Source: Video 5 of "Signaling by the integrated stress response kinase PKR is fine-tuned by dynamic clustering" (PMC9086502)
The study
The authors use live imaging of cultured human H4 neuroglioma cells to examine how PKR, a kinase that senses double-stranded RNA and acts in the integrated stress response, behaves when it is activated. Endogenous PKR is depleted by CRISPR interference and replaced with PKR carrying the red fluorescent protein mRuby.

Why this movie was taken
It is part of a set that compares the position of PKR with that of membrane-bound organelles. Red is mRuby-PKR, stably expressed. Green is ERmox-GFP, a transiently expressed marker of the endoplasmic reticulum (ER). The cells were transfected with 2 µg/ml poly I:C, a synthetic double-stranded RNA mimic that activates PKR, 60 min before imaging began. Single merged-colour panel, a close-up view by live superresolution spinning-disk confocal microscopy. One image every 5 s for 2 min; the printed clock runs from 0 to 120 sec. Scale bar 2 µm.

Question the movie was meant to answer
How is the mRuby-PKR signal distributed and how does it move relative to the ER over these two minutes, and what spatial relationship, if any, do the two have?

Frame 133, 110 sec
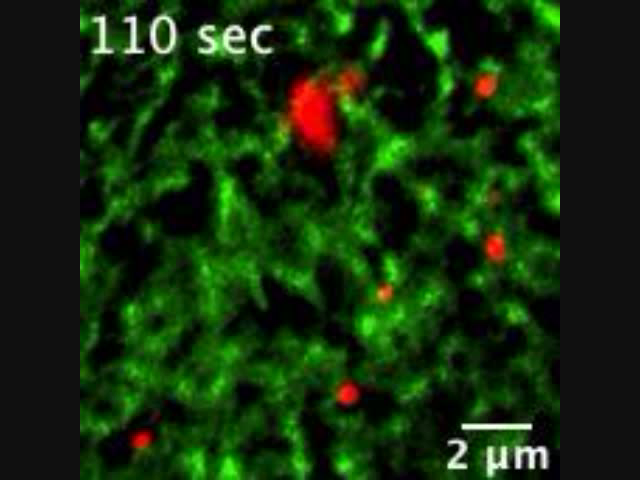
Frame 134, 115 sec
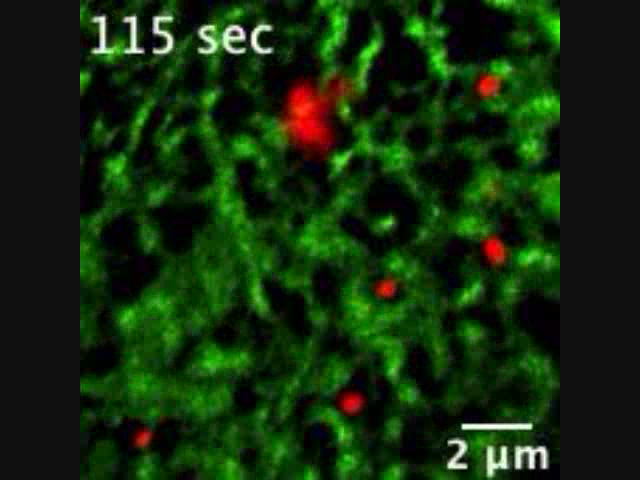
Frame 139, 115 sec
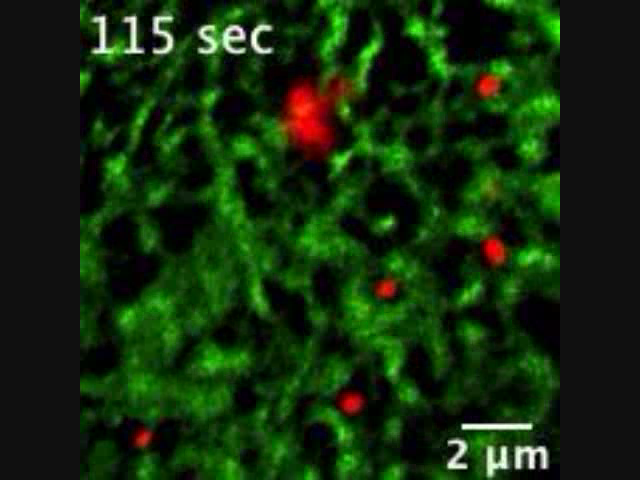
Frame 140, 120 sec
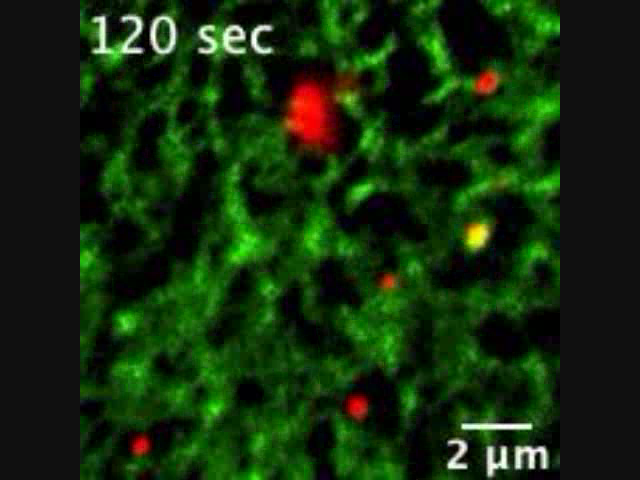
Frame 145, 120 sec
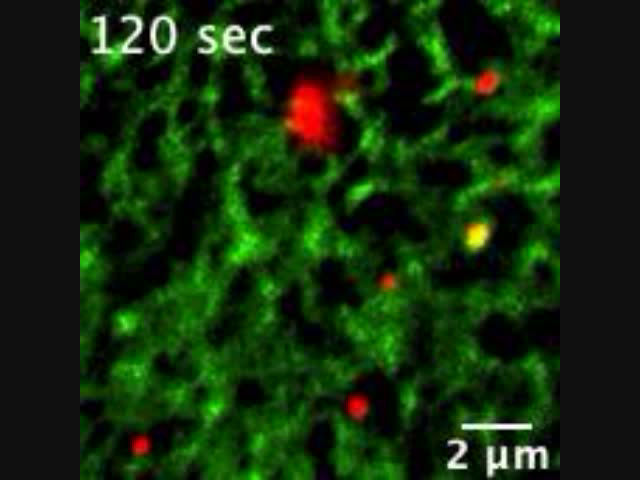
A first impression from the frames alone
A PKR punctum carries strong, filled, centred ERmox-GFP signal in the final image, one step after showing almost none. Seen: at 115 s the punctum is almost purely mRuby. At 120 s a body about 0.65 µm away, of similar size, emits strongly in both channels, and its GFP is among the brightest in view although dark gap surrounds most of it. Established: ERmox-GFP is lumenal and PKR is cytosolic, so true mixing is unexpected. Inference: it could be a vertical ER tubule or ER fragment in register with the punctum, a degradative body (for example ER-phagy or lysosomal) holding both proteins, or a different dual-emitting body that replaced the punctum in focus. The isolated GFP with no visible continuity to the mesh makes ordinary ER overlap less comfortable. Confidence is high for the signal and low for its cause. It is a single image at the end.

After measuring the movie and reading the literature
A PKR dot overlaps a bright ER spot
In the last image one cluster of the RNA-sensing kinase PKR turns from red to yellow because bright ER signal fills its outline; the likeliest but untested cause is that the cluster came to lie over or under a bright ER knot, and the paper prints this same image as an example of brief contact with the ER.

The deciding tests, a later image, a z-stack and a lysosome or autophagosome marker in the same cell, do not exist in this file. The event is one cluster in one exposure, 1 of 138 punctum-images. The signal is shown; the cause is inferred.

PKR is a cytosolic kinase that gathers into clusters when cells take up double-stranded RNA. The green marker fills the inside of the ER, so the two should not mix. Between 115 and 120 s, mean GFP over one cluster rises from 22 to 199, with green and red centres 0.02 um apart. Crosstalk, drift and splicing do not explain it.

The setting favours ordinary overlap. Two ER nodes lay 0.30 and 0.48 um from the spot in the image before. Compact bright ER blobs with dark surroundings are common, 89 in 25 images. Laid over 67 such ER-only blobs, the red outline matches at correlation above 0.85 on 20 and above 0.9 on 5, so the tight registration is not special. The same cluster carried a bright ER cap at the start and later lost it.

The best comparison is Video 4, with green mitochondria and an image each second. One cluster beside a mitochondrial tip turns yellow for about 6 s, GFP-channel signal 103 to about 200, then red again. This shows in one event that contact or overlap with a membrane organelle can fill a cluster with green without lasting mixing. It is another organelle, and its green channel is saturated.

Several measurements go the other way. None of the 67 ER-only blobs fills the outline as brightly (maximum 188.6 against 199), and the nodes beside the cluster gave only 119-144, so one had to brighten or come into focus. No random placement in 48,000 matched the registration. The cluster's 0.68 um step is exceeded by only 2 of 23, so identity is likely, not certain. I therefore put overlap at 74%, and leave a different body, ER wrapping and a degradative body open.

The paper prints this very image: Figure S3B at 120 s shows the yellow cluster under 'transient association' with the ER. Figure S3A shows PKR clusters apart from LC3 and LAMP1 in fixed cells. ER contact of membraneless granules was known for P-bodies (PMC10088059) and ERmoxGFP blobs are described (PMC6742417). Little is left as new, and I score it low.

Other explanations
1. A different dual-emitting body in focus, about 9%. For: large step, one image, unusual GFP brightness. Against: no other candidate for the missing punctum; red size and brightness agree (area 0.36 against 0.28-0.34 um2; red mean 195 against 189-197 in the previous four images).
2. Specific contact or ER wrapping of the cluster, about 9%. For: exact register, GFP brighter than any of the 67 ER-only blobs. Against: no ring; light microscopy here cannot separate contact from overlap.
3. Degradative or autophagic body holding both proteins, about 7%. For: similar size, both colours, mostly dark surround. Against: GFP 22 five seconds before if the same object; fixed-cell panels show PKR clusters apart from LC3 and LAMP1 (Fig S3A), but not in this cell and not with an ER marker.
4. Bleed-through, splice or compression, about 1%: crosstalk measured and the paper's separate rendering shows the same yellow punctum.

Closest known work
Nearest: PMC9086502 (source, opened passages): the same image, printed as transient ER association; what remains is only the measurement of how filled and registered this one event is. PMC10088059 (Lee 2020, opened passages): P-bodies contact ER tubules stably or transiently and are recruited to and released from ER in 2-min movies; different granule, and contact was tested by a proximity reporter that is missing here. PMC6742417 (Gao 2019, opened passages): the same ERmoxGFP reporter forms dynamic lumenal blobs in tubules; no PKR. PMC9388085 (PKR dsRNA foci, opened by term search): ER, lysosome and autophagy terms gave only a reference-list hit. PMC8486381 (ER condensates delivered by ER-phagy; search result only, not opened): lumenal cargo, not cytosolic PKR.

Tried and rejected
Splice or repeats: 25 ordinary images. Drift: 1-2 px. Crosstalk both ways: too small. Random placement: 20 of 48,000 reach correlation >0.8 with GFP >150, 0 reach >0.9; this tests random positions, not a punctum already beside ER, so the 67-blob test was added: shape ordinary, brightness not matched. Step-size argument weakened: only 2 of 23 steps are larger. Lower-centre automatic track fails at 10-30, 80 and 110 s; those values not used. The right-hand tracker failed at 120 s and that image was measured separately. Video 4 green is saturated (maximum 255), and only 1 sampled image of that event exceeds correlation 0.8. A check finds one other isolated green blob with strong red, at 65 s (528,192); it was not pursued.

